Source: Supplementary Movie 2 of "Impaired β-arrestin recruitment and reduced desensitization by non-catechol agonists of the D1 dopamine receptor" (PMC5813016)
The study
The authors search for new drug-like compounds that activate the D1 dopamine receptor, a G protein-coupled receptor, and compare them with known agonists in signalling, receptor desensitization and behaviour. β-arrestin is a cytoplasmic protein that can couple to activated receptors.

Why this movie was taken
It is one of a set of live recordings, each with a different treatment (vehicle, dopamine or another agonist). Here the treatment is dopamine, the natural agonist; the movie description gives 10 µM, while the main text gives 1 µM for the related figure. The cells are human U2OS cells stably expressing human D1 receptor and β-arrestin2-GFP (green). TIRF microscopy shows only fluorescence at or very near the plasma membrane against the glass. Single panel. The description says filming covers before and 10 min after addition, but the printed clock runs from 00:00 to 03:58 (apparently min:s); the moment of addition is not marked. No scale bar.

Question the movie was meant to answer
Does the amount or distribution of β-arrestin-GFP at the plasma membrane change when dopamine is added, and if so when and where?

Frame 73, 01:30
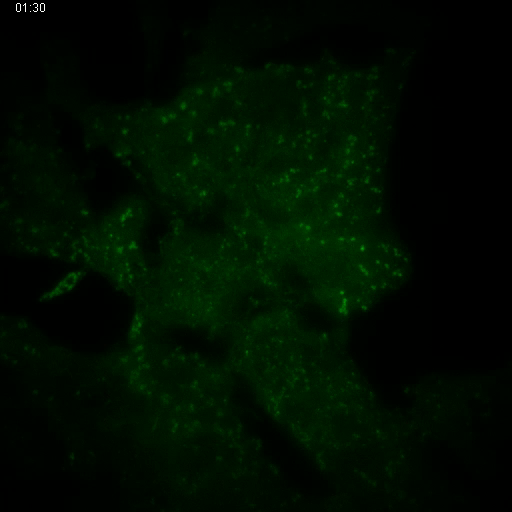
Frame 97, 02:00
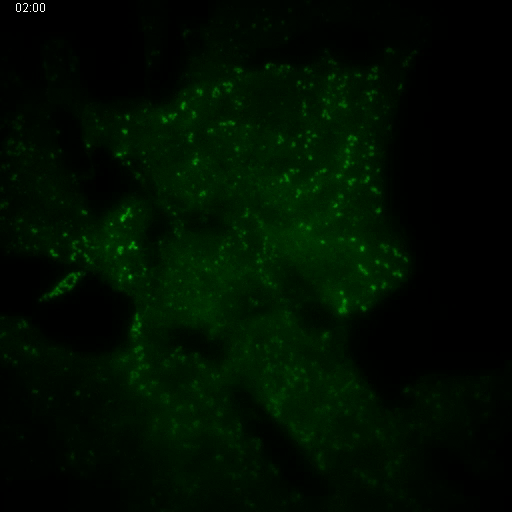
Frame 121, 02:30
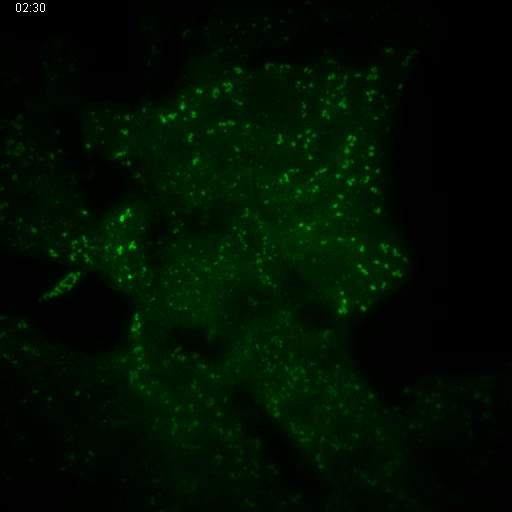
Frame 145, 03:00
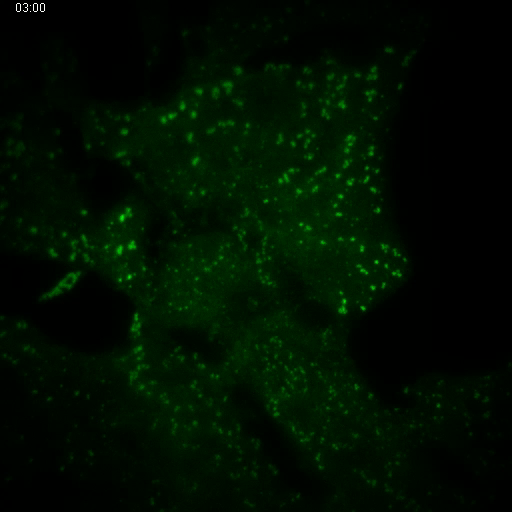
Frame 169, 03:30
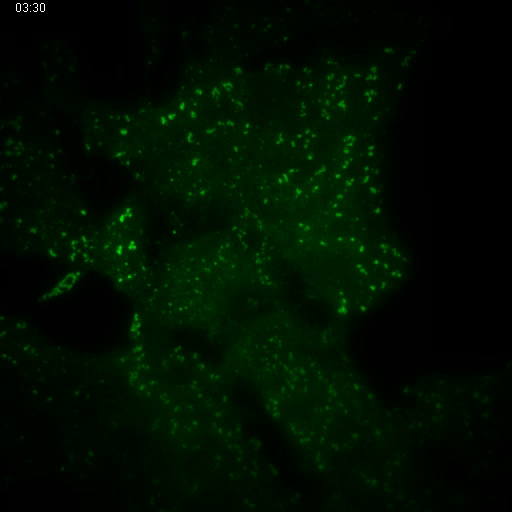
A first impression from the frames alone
Dark gaps around the central region widen and its upper edge sharpens after dopamine. In the baseline the centre has only small separate dark patches and its haze runs into the upper half. From about 02:00 the dark zone above the centre is broader, and by 03:20-03:58 the central region has a crisp, nearly straight upper edge. On its right, a small dark patch lengthens into a diagonal band. The outer margins barely move, so this is a local change in the contact zone. Possible causes are membrane lifting from the glass, a separate cell or sheet beneath or beside the others drawing back, or loss of adhesion. cAMP from D1 can alter contractility and adhesion, so a dopamine link is conceivable, but spontaneous movement is equally possible. The notes call the footprint stable and treat the darkening as a minor confound, yet it also changes the apparent arrestin at central sites.

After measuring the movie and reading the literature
Gaps between cells slowly shift and merge
In one clump of cells given dopamine, some dark gaps widen and join while others fill in; the clearest change began before the dopamine marker, and gaps also widen and shrink in vehicle-treated cells, so this is most likely ordinary cell-edge movement, although a drug effect has not been tested.

What cannot be tested comes first. These files contain no membrane marker, no forskolin or PKA inhibitor, and one field per treatment. That dark zones are gaps or lifted membrane is inference, and cause is untested.

The reader saw real changes. Beside the right lobe, two dark patches become one diagonal band; the bridge between them falls from 1.05 to 0.36 of central cytoplasm. The strip below the upper central edge darkens from 0.81 to 0.42, and the edge is steeper at the end in 3 of 3 columns, though it clearly moves in only 1 of 3. Drift is negligible.

"Gaps widen after dopamine" is too broad. Two of six dark zones grow and four shrink. A marker, probably showing addition, is on at frames 49-65. The bridge fell fastest before it, although the surrounding patch as a whole did not slow afterwards. The upper strip fell mainly later, fastest at frames 113-160. Over the whole footprint, the share darkening is 1.15% before the marker and 0.84-1.2% in the windows across and after it. So dopamine did not raise the overall rate in this field.

The other movies are mixed. Gaps both widen and shrink in 3 of 3, including vehicle, where 2 of 5 widen and 2 shrink at one threshold. That argues against a dopamine-specific event. But vehicle is much quieter in darkening, and SKF-81297 and PF-6142 show a burst in the window spanning the marker that vehicle lacks. This speaks against my reading. It is weakened because dopamine itself shows no burst, the dopamine field was over ten times more active than the vehicle field before any drug, and addition disturbance, focus or diffuse arrestin moving to puncta are not excluded.

The paper displays the change without remark. Supplementary Figure 1a shows this field with separate patches at 0 min and a band by 10 min, and vehicle gaps also reshape. Its legend, Figures 2 and 4, the movie descriptions and the passages found concern arrestin only. The nearest paper I opened, PMC10724141, establishes TIRF-visible protrusion-retraction cycles, some spontaneous; only the setting is left as new.

I commit to ordinary edge turnover at about 75%, with a D1 effect about 12%, optics or redistribution about 7% and addition disturbance about 6%. A membrane dye with forskolin, vehicle and several fields would decide it. Until then, arrestin intensity at these moving margins may partly reflect membrane contact.

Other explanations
1. D1-cAMP alters contractility or adhesion (about 12%). For: late upper-edge retreat; marker-spanning darkening in 2 of 3 agonist movies and not in vehicle; long-window darkened area 3184, 1683 and 3661 px in agonist movies against 1019 in vehicle. Against: no such burst with dopamine itself; clearest change starts before the marker; fields differ before the drug; one field each.
2. Disturbance from the addition (about 6%). For: the SKF and PF-6142 bursts fall around the marker and then subside. Against: absent in the one vehicle movie and weak in the dopamine movie; the upper-edge retreat is late.
3. Focus or TIRF-depth change, or loss of diffuse arrestin to puncta making dim zones darker (about 7% as main cause). For: focus fluctuates, right-lobe haze falls about 10%, and normalised background can mix with recruitment. Against: neighbouring gaps change in opposite directions and one edge moves about 22 px; PF-6142, a weak recruiter, darkens too.

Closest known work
PMC10724141 (opened by keyword passages) is the nearest: TIRF of Rac/Rho-coupled protrusion-retraction cycles, including spontaneous ones in A431 cells; U2OS cells were tested for Rac-to-Rho crosstalk. Same: local edge protrusion and retraction seen by TIRF. Differs: edge cycles tracked with a volume marker, no dopamine, no arrestin, no cluster gaps.
PMC7815704 (opened by keyword passages): review of lamellipodia closing spontaneous or mediator-induced gaps in endothelium. Same: local intercellular gap dynamics. Differs: endothelial cells with VE-cadherin.
PMC8942371, PMC4766498 (search openings only): Rho GTPases in protrusion and retraction. PMC3510439 (search opening only): PKA-RhoA phosphorylation and rapid phenotype change.
PMC5813016: the source.
Left as new: only the specific setting (D1-U2OS clusters); no mechanism or drug dependence is shown. No hit in checks described D1-induced gap change in U2OS cells, but the search covers titles and abstracts only.

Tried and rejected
Drift as cause: 0.4 px or less per axis in main; PF-6142 drifts up to about 2.5 px, so its small changes are less reliable. Uniform fading or defocus: rejected by opposite changes in neighbouring zones. General widening: rejected, 2 of 6 zones grow. Post-dopamine onset of the bridge: rejected. My earlier statement that vehicle's three clear gaps all narrow: withdrawn; 2 of 5 widen and 2 shrink at 0.6, though total dark area falls 4028 to 2864 at threshold 0.7. My earlier statement of no acceleration in any agonist movie: withdrawn; marker-spanning bursts in 2 of 3. A check's long-window comparison and a check's patches were selected on post-baseline darkening, so they favour later change; a check used equal windows over the whole footprint and a selection spanning both sides of the marker. A first multi-movie script returned nothing. Thresholds were chosen after seeing the movie.

